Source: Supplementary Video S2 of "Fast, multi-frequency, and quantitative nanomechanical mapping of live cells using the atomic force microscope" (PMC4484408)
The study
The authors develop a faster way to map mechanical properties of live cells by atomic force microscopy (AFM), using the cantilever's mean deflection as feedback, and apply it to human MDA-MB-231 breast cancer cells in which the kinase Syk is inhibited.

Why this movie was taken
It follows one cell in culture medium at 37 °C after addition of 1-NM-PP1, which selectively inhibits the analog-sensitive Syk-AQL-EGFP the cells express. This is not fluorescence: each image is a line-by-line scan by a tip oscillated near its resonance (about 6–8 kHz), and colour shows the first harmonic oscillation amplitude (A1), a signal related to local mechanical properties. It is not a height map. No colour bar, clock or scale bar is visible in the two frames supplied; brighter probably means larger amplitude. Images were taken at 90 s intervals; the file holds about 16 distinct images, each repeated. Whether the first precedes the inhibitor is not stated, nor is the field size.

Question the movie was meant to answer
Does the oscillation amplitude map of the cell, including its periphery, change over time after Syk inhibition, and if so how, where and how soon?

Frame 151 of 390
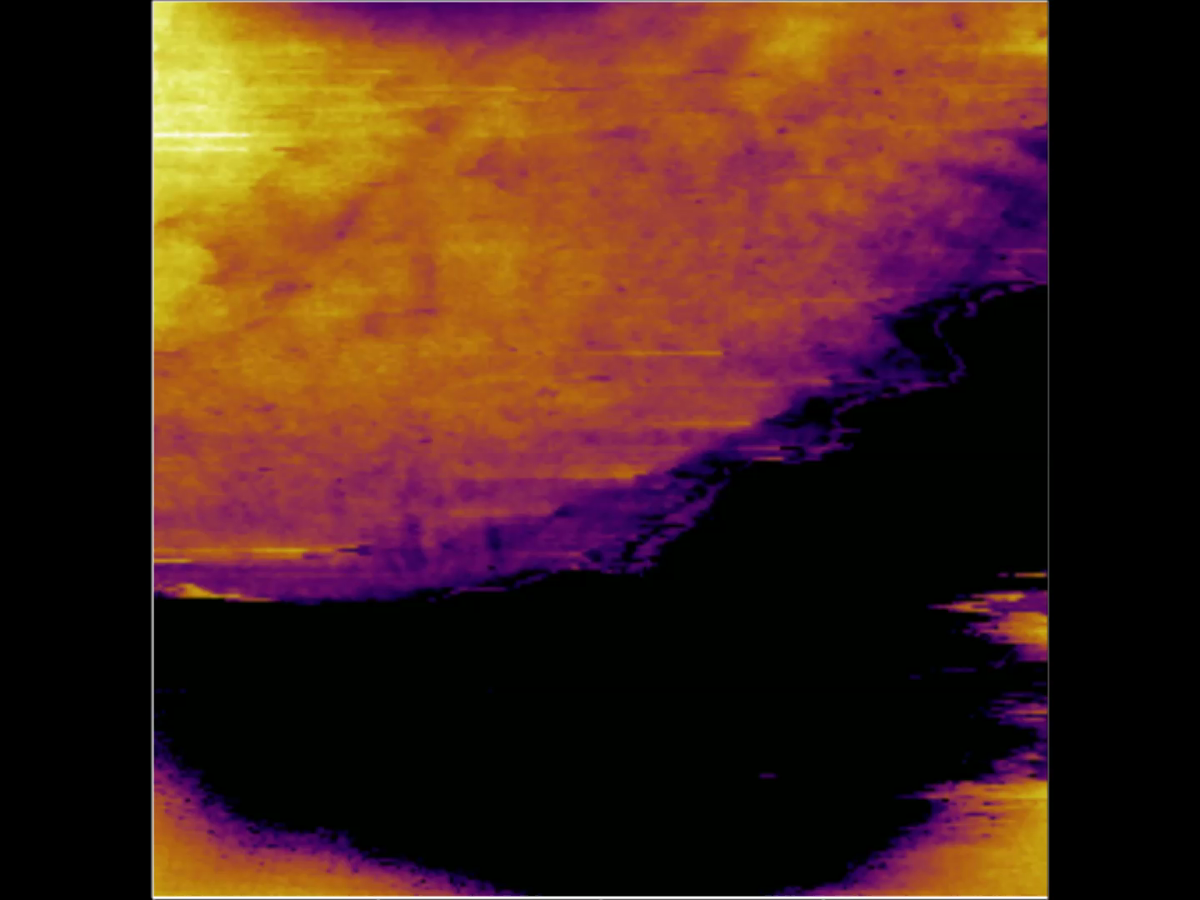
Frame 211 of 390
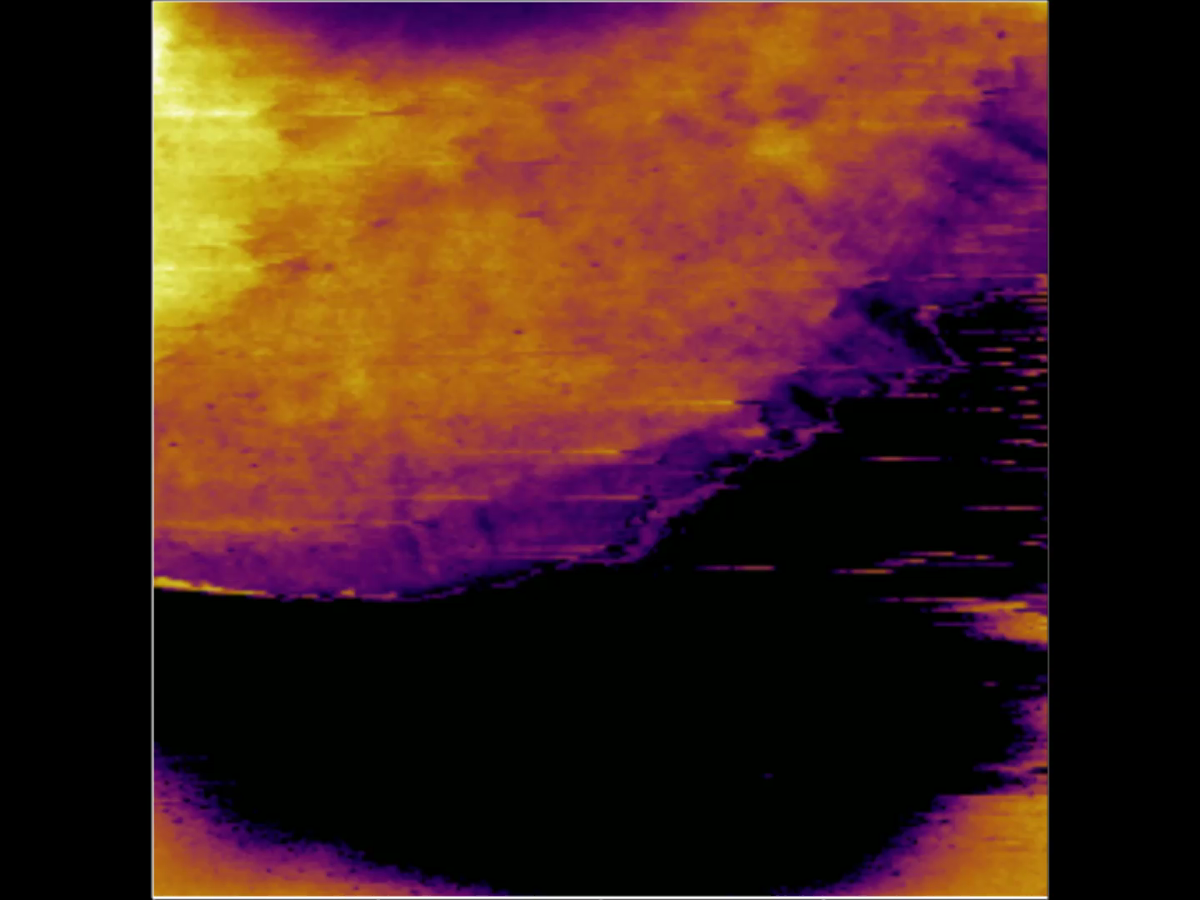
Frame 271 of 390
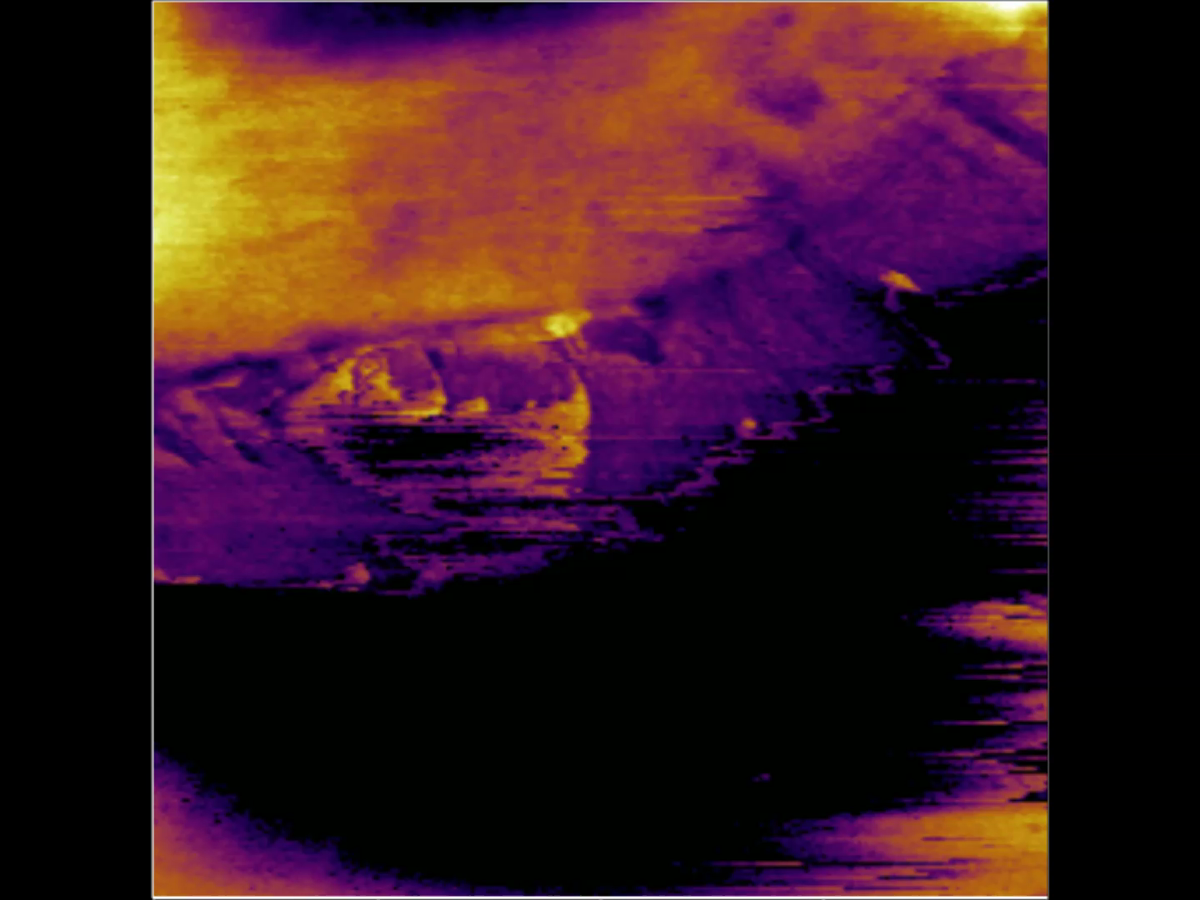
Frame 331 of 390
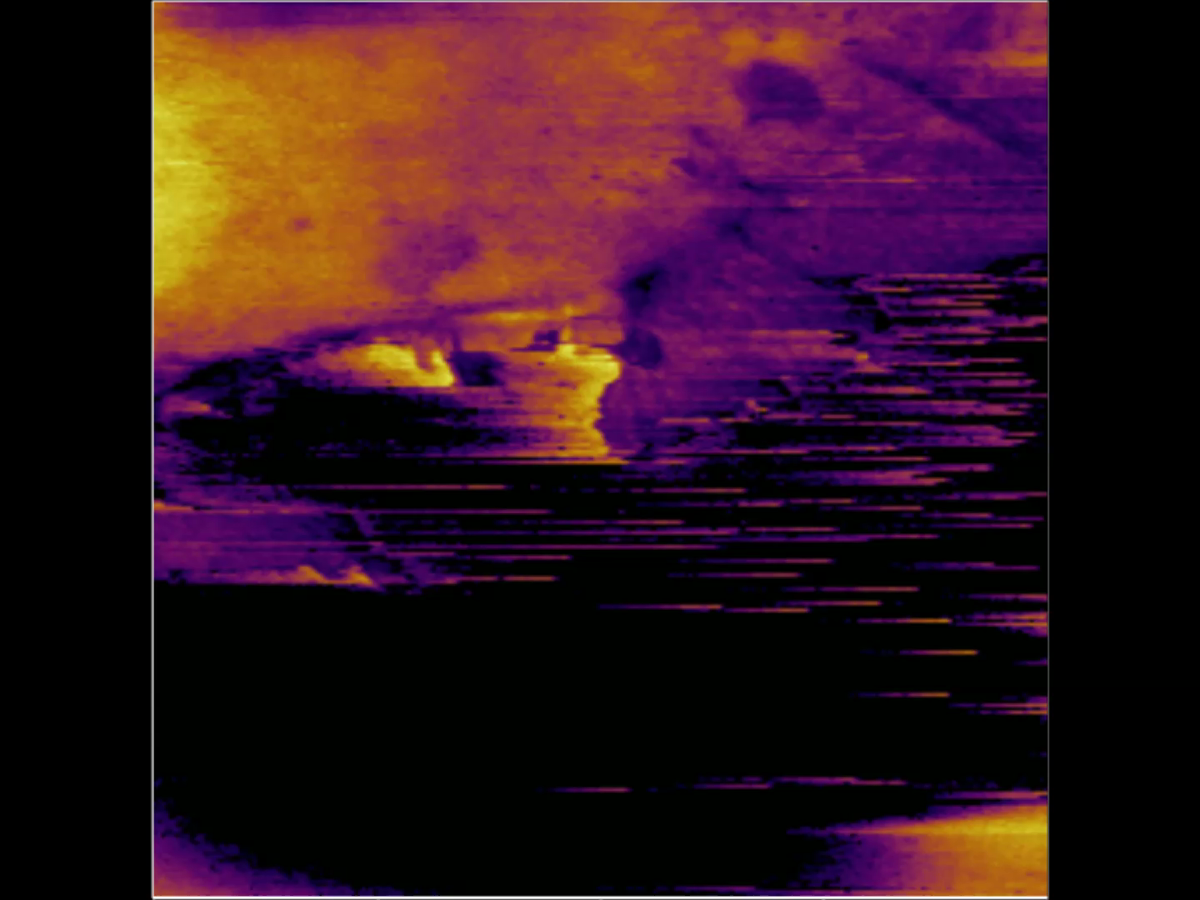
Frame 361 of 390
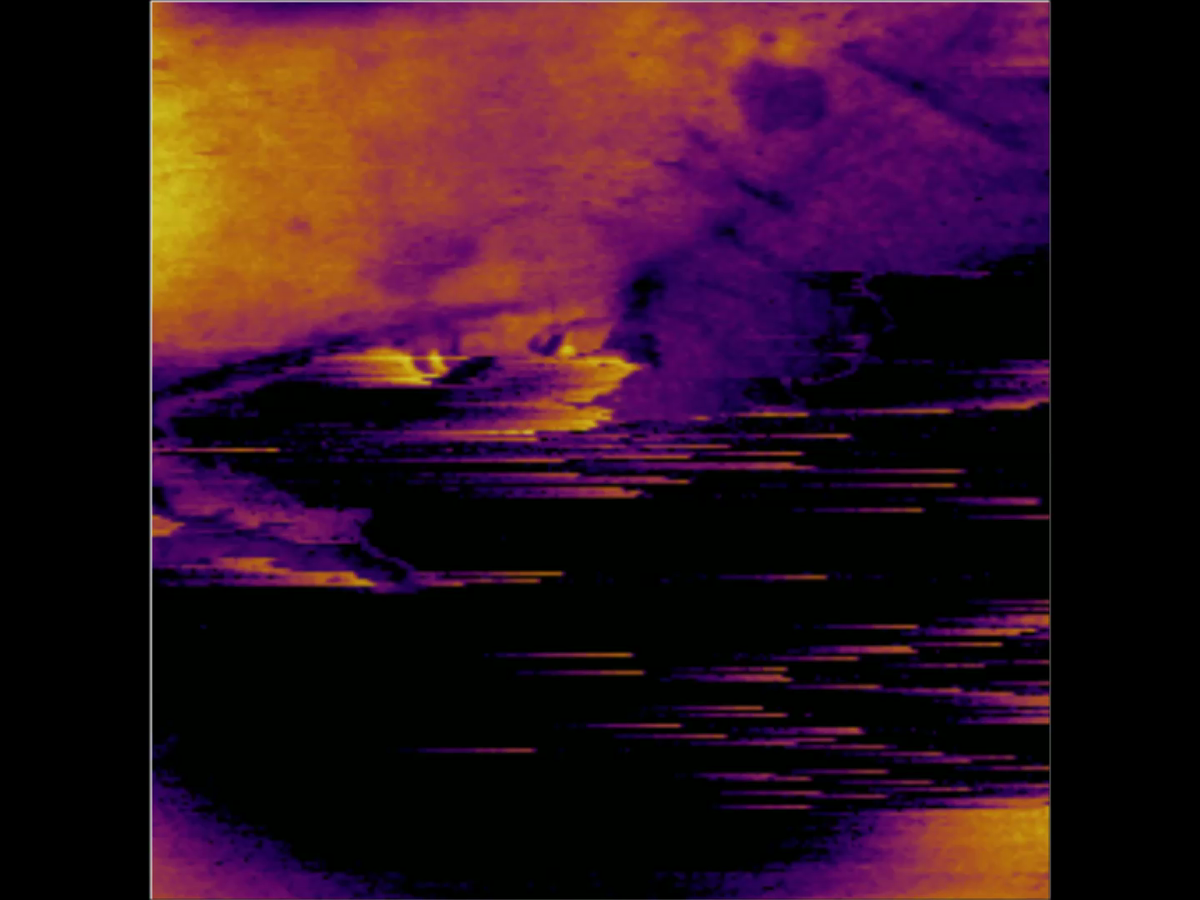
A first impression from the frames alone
A local high-amplitude patch appears in the body at the rupture site one scan before the sheet opens. At frame 247 a horizontally elongated higher-amplitude patch sits in the body, well inside the margin. It is fainter at frame 211. At frame 271 the new body boundary and the upper rim of the hole lie at about the same distance from the margin. The notes describe the separation but no precursor here. Inference: cytoplasm could have softened, lifted off its adhesions or bulged before the cortex let go, so a local rise in amplitude may predict failure. Slow feedback drift across scan lines could produce a similar horizontal patch.

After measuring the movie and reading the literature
Cell sheet looks different before it tears
In one drug-treated cancer cell that tore once, the area around the coming tear already read mechanically differently from the cell body beside it in the 90-second scan before, but similar patches elsewhere did not tear, so it cannot be called a predictor.

What cannot be tested comes first. This is one cell and one tear, with no untreated cell, no non-tearing cell and no height movie. Prediction, mechanism and the role of Syk therefore remain open, and the specificity test that could be run came out weak.

When Syk is inhibited in this MDA-MB-231 cell, the body eventually parts from its front sheet and a hole is first seen in scan 10 (frames 271-300). The first reader saw a bright amplitude patch there one scan earlier. It is real: it lies across the coming boundary and upper gap in scan 9 (frames 241-270). But amplitude barely rises (left lobe 116 to 112, right 94 to 102); the body above darkens (118 to 94). Part of its streaking is scan-line noise (row share 24%).

Phase lag is clearer. Two irregular lobes brighten in scan 9, and 88% of the rising pixels lie below the line that becomes the new body edge, against 63% of the area. Mean deflection, which the authors read as cortical actin, is low inside the future gap from scan 4 on, and rises abruptly in the body above it in scan 9.

Several measurements go against a local precursor. Thirteen to 19% of outlines placed elsewhere score higher in phase or amplitude; comparable phase patches in scans 4-7 did not tear; low-deflection pixels are commoner outside the gap; and the lower gap shows no change. Storage falls in the lobes, but also in a left control and just above the boundary; indentation rises almost everywhere measured. Loss rises most at the right lobe. File order of these maps does not match their titles.

My inference is that inward contraction leaves a thinned or weakened band that gives way (about 45%). The main rival is a hollow that under-loads the tip. Regression on deflection and position under-predicts phase (47.9 against 56.9) but nearly accounts for amplitude (90.1 against 92.9), and its phase fit is weak. Tip damage is not excluded; a bulge is unsupported.

The paper describes contraction, transverse arcs and adhesion release, but no hole or precursor in what I read, and Fig. 6 shows a different series. The nearest paper opened maps endothelial tunnels after they stabilise. What is left as new is one pre-opening multi-channel scan: a lead worth repeating with topography, not an established predictor.

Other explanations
1. Load/feedback coupling (30%): a hollow makes the A0 feedback under-load the tip, which raises A1 and phase with no material change. For: A0 is the feedback signal; A0 low at (129,116) matches phase lobe (127,116). Against: a regression trained on scans 5-8 predicts phase 47.9 in the gap at scan 9, observed 56.9; A0-dark pixels have phase 74.7 in the gap, 54.8 outside. Weak test: phase R2 0.16; A1 (R2 0.73) is predicted at 90.1 against 92.9 observed, so A1 itself needs little beyond A0 and position.
2. Line-by-line drift (10%): part of the A1 stripes (row share 24%); does not explain phase or A0 outlines. Dish test impossible, A1 is black there.
3. Tip-induced damage to a thin sheet (10%): mean force 1.5-2.5 nN; not excluded, needs an unscanned cell.
4. Bulge, blister or lift-off, the first reader's idea (5%): low A0 favours a hollow, but height is not available, so not excluded.

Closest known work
Nearest opened outside the source: PMC5490010 (passages). Endothelial tunnels open by cellular dewetting under tension; AFM finds a stiff actin ring around stabilised tunnels. Same: a hole in a spread cell with a raised rim (bright A0 here). Differs: toxin-treated endothelium, AFM engaged after stabilisation. Left as new: a multi-channel AFM scan of a site before it opens, n = 1.
PMC4484408 (source, opened): same data; arcs and adhesion release reported, no hole or precursor in what I read.
Not opened, abstracts from searches only: PMC10043271 (biomimetic cortex, stress, actin reorganisation and rupture), PMC2535565 (actin flow and adhesions), PMC4348644 (high-speed AFM of live cells).

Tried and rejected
Drift or misregistration: shifts <=0.2 px in A1 between scans 7-10. Repeats or splices: each scan held 30 frames. Gap-wide A1 rise: rejected, 89->82 with ring 91->82. Pixel classifier for the gap at scan 9: A1 AUC 0.48, phase 0.77, A0 0.25 (low A0 marks it; but it was already 0.22 at scan 5, so it gives no timing). Pure line artefact: rejected for phase and A0, partly kept for A1. Site-specific softening: not supported. My labels 'Es' and 'El' in checks were wrong; corrected in a check. Boundary and lobe boxes were chosen after seeing the outcome, so their contrasts are descriptive, not tests. Literature: seven searches.

